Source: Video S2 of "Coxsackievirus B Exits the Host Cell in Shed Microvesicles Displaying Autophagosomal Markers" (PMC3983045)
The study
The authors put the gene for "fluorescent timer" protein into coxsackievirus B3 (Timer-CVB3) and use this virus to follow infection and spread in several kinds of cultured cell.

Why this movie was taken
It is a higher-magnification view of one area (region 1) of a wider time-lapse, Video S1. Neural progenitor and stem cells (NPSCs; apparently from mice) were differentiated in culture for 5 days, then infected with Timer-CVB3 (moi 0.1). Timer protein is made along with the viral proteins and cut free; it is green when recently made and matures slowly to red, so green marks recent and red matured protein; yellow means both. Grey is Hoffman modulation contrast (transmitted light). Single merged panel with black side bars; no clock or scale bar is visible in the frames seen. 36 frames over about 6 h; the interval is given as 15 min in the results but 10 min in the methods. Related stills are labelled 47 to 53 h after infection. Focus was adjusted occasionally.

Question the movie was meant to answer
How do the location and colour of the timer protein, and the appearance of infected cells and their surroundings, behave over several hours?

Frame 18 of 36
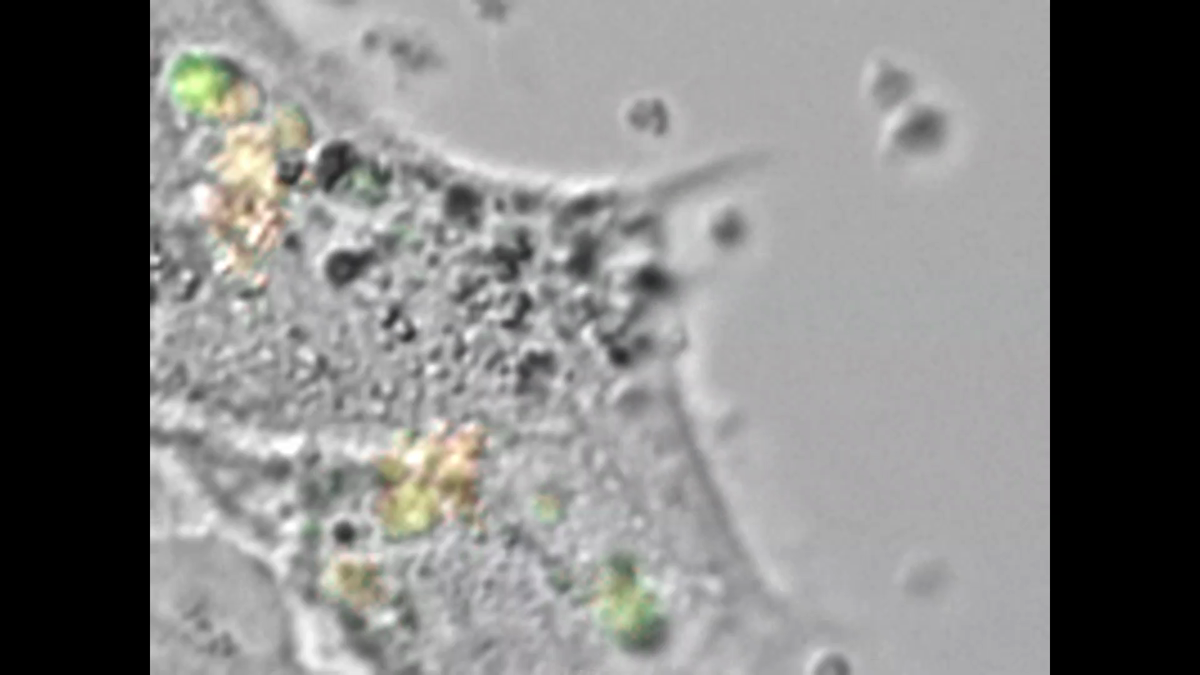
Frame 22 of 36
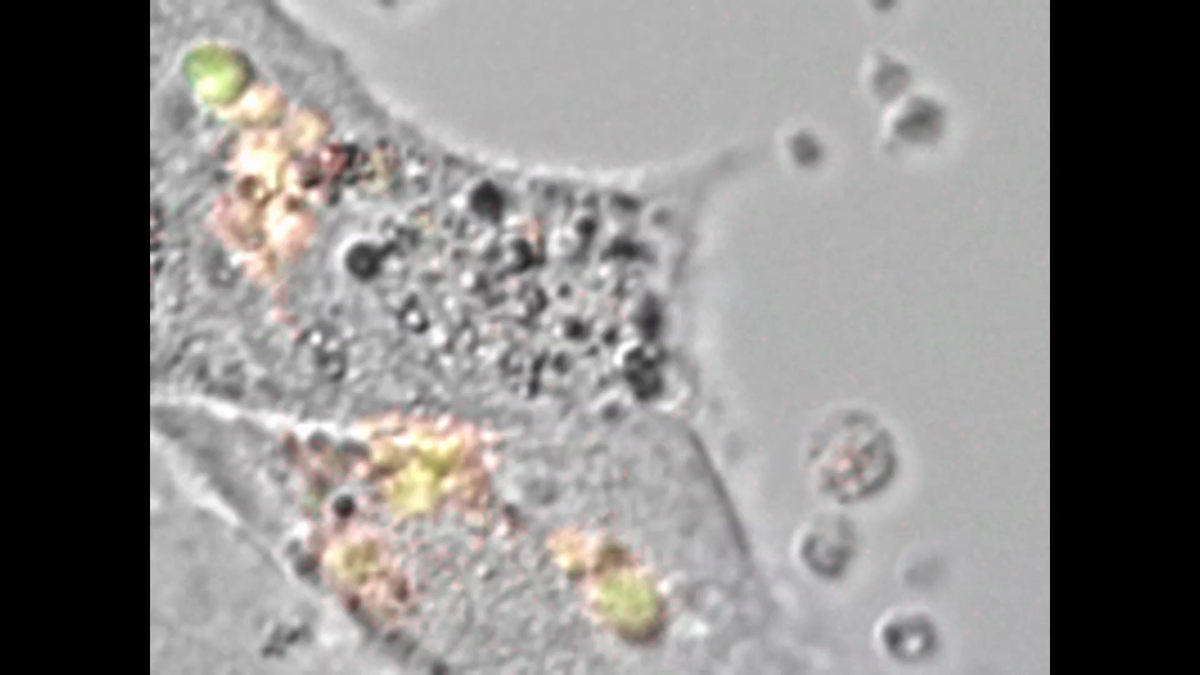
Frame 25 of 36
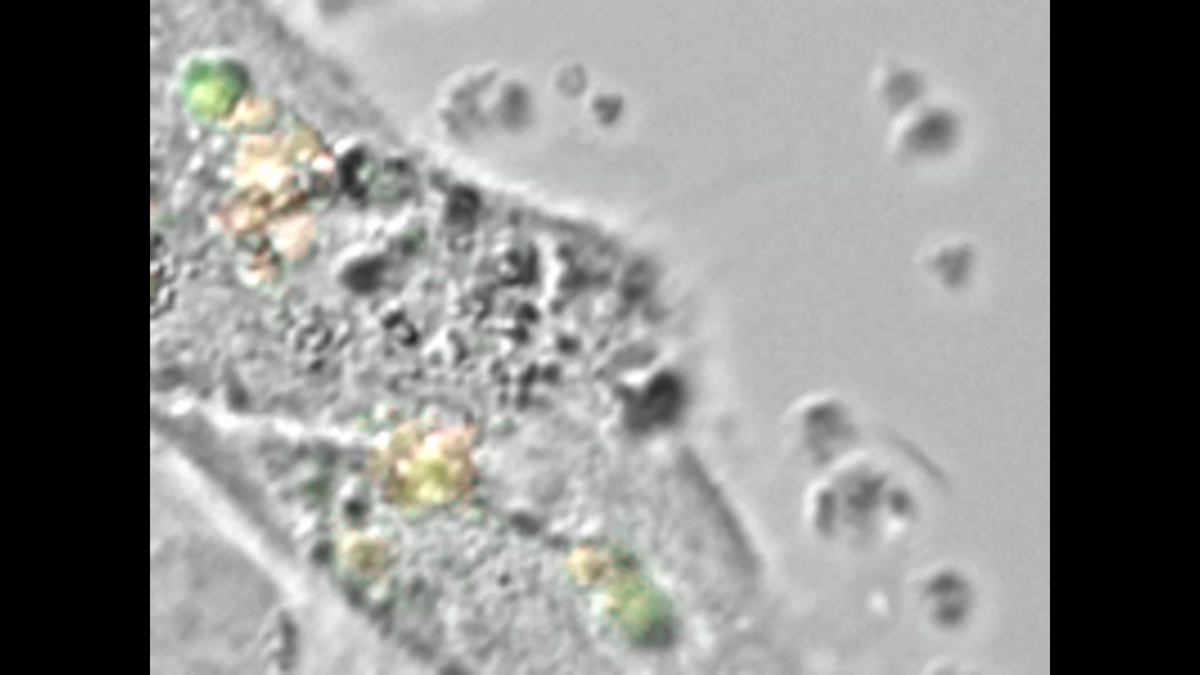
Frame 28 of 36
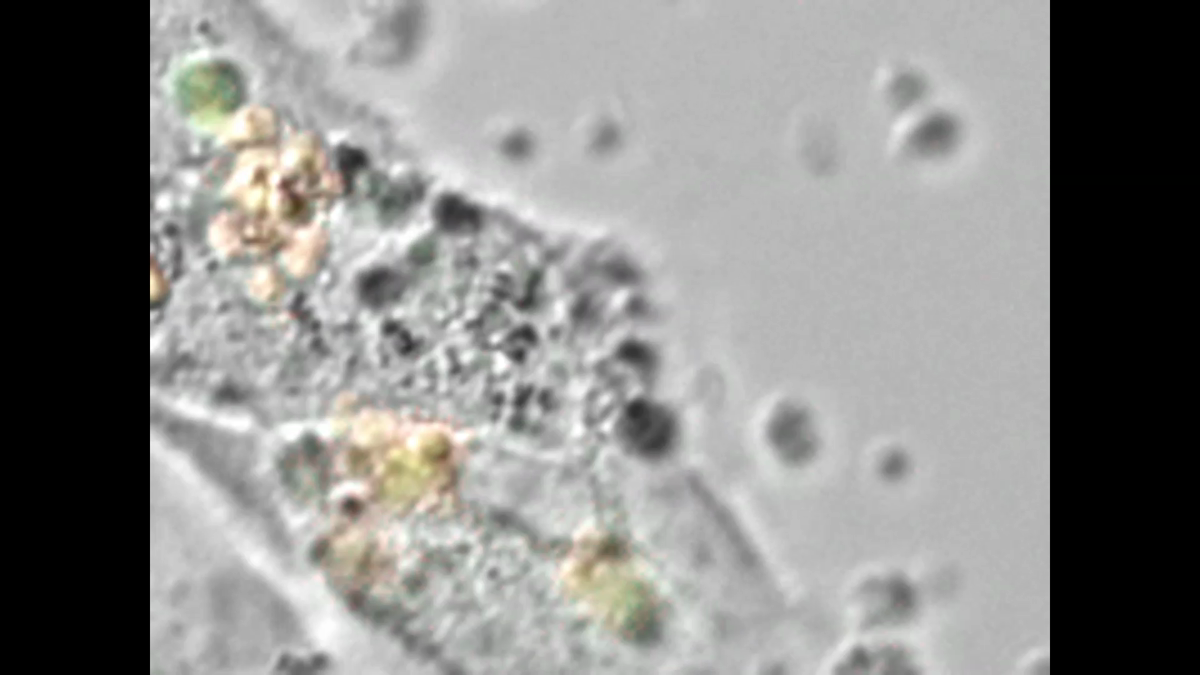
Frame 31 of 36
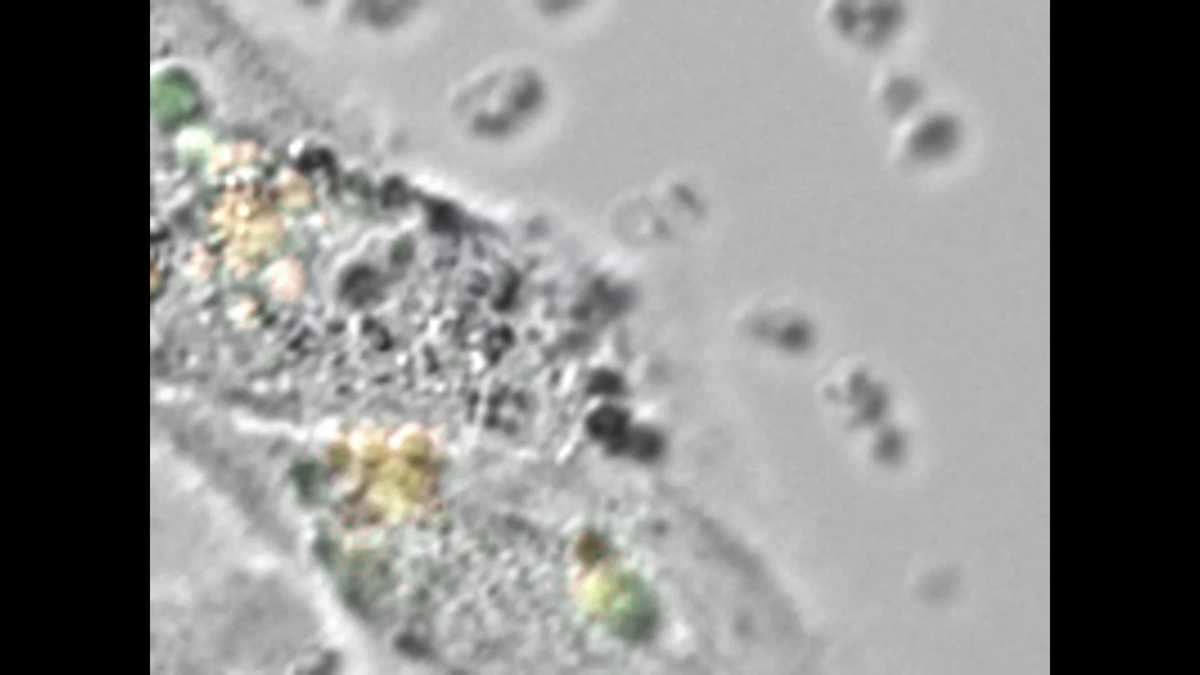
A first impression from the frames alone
Dark granules at the corner gather into a mass at the cell edge, which divides and leaves one compact body just outside. Seen: dark granules at the lower end of the corner (frames 17-21) become a raised mass at the margin (22-25), a compact sphere (26-30), touching round bodies (31), an irregular chain (33-34), and finally a part drawn in along the edge plus a dark body just outside (36). The earlier notes began the story at the mass. The sheets suggest it may start from granules that were already inside the cell, and no drifting particle is clearly seen landing there. Known: CVB can leave cells in shed vesicles, and blebbing cells can release vesicles. Inference: the cell may be extruding lipid- or vacuole-rich content while it stays spread. The mass carries no clear timer, so it may be cargo-poor or below detection. Adherent debris remains possible.

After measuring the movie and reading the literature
Dark cell-edge clump with no release shown
In one virus-infected cell, dark granules gather into a clump at the cell's corner and rearrange, but the piece that seemed to be left outside stays beside the edge in five later frames of a wider movie, so release is not shown.

The decisive tests for this claim, a membrane label and an uninfected time-lapse, do not exist in this paper. What can be tested is continuity, and the fate of the body said to be left outside. This is one event in one cell; it repeats in 0 of 2 independent fields (S3, S4).

The gathering is real. Dark granules lie inside the corner in frames 16-18, form two bodies inside the bright rim by 19-21, and become one mass in 23-24. The two bodies of frame 22 supply 79-90% of the area of frame 23, depending on the cut-off. The rest is unexplained: focus, rounding, or a particle missed between frames.

The later breakup is less tidy than described. Pieces appear, line up as a chain and separate again, and the frames at which they count as separate depend on the cut-off.

The claim that a body is left just outside is not supported. Video S1 shows the same cell frame for frame and runs five frames longer. In S1 36-41 the body stays within about 3 S1 pixels, 9-11 pixels from the next dark body at the margin. That shows it did not drift off. It does not prove it is still inside: a bright strip separates it from the margin in S1 36, later joining depends on the cut-off, and its dark area shrinks. An extruded piece stuck to the outside stays possible.

Focus matters. A similar corner mass in frames 6-13 fell from 4138 to 1832 px between frames 10 and 11 as focus sharpened, and dispersed. The mass has no visible timer colour, while the same measure finds the clusters; that says little about virus in a compressed merge.

The best reading is crowding of existing granules into an edge bulge, not seen to be shed (about 65%). Cause, membrane position and granule identity are untested. I first thought retraction drove it, but the measured edge moves inward mainly after the mass forms.

The authors already say these videos show 'possible ejection' and that some particles may be debris. Figure 8 stops at frame 9, Figure 7E includes the end state unmarked, and Figures 9 and 10 show labelled vesicles at cell edges and blebbing. That paper is the nearest known work; only this mass's time course is left. Its use is a caution: the clip ends too early to count this as release.

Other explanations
(1) Extrusion of granule-rich content that stays stuck to the outside: about 13%. For: projection beyond the margin in 32-36; bright strip in S1 36; the paper describes vesicles at the membrane. Against: no piece followed away; body stays put through S1 41. A membrane label is needed and cannot be had here.
(2) Debris from the medium sticking to the edge: about 12%. For: passing particles (x 730, y 230 in frame 18; x 765, y 415 in frame 23), the 10-21% gain, and the authors' own caution about debris. Against: both main bodies precede the jump and no landing is seen; the 10-15 min interval could hide one.
(3) Mainly an optical effect of focus and Hoffman shading: about 10% as the whole cause, likely contributory. For: the frame 10-11 change and cut-off-dependent splitting. Against: stepwise movement and joining at all three cut-offs across frames 21-28 with fairly stable sharpness.

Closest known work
Nearest: PMC3983045 itself (opened). Same: vesicular bodies at the edge of infected NPSCs (Fig. 9B), blebbing (Fig. 10B), possible ejection in this movie. Different: theirs are mostly timer-, 3A- or LC3-positive; this mass has no visible timer and is not seen to leave. What is left as new: only the time course of one colourless mass and its persistence to S1 frame 41.
PMC5869532 (opened, passages): enterovirus autophagosomes traffic to the periphery, fuse and release vesicles; submicroscopic and released, unlike here. PMC12841461 (opened, only a reference-list passage returned; abstract): CVB3 leaves in mitophagosome-derived vesicles. Abstract only, not opened: PMC5833838 and PMC9469980 (CVB autophagosomes), PMC4632591 (blebs expand and retract).

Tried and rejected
Landing particle in frames 16-23: none seen. Timer colour in the mass: none above background, while the clusters are detected. Detachment after S2 ends: not seen in S1 36-41, but the continuity test is ambiguous. Clean division: depends on the cut-off. Retraction as driver: timing does not support it, edge estimate noisy. Repeat in S3 and S4: 0 of 2. Repeated frames: every neighbouring pair differs. Not possible here: membrane label, lipid or LC3 stain, 3D, uninfected time-lapse.

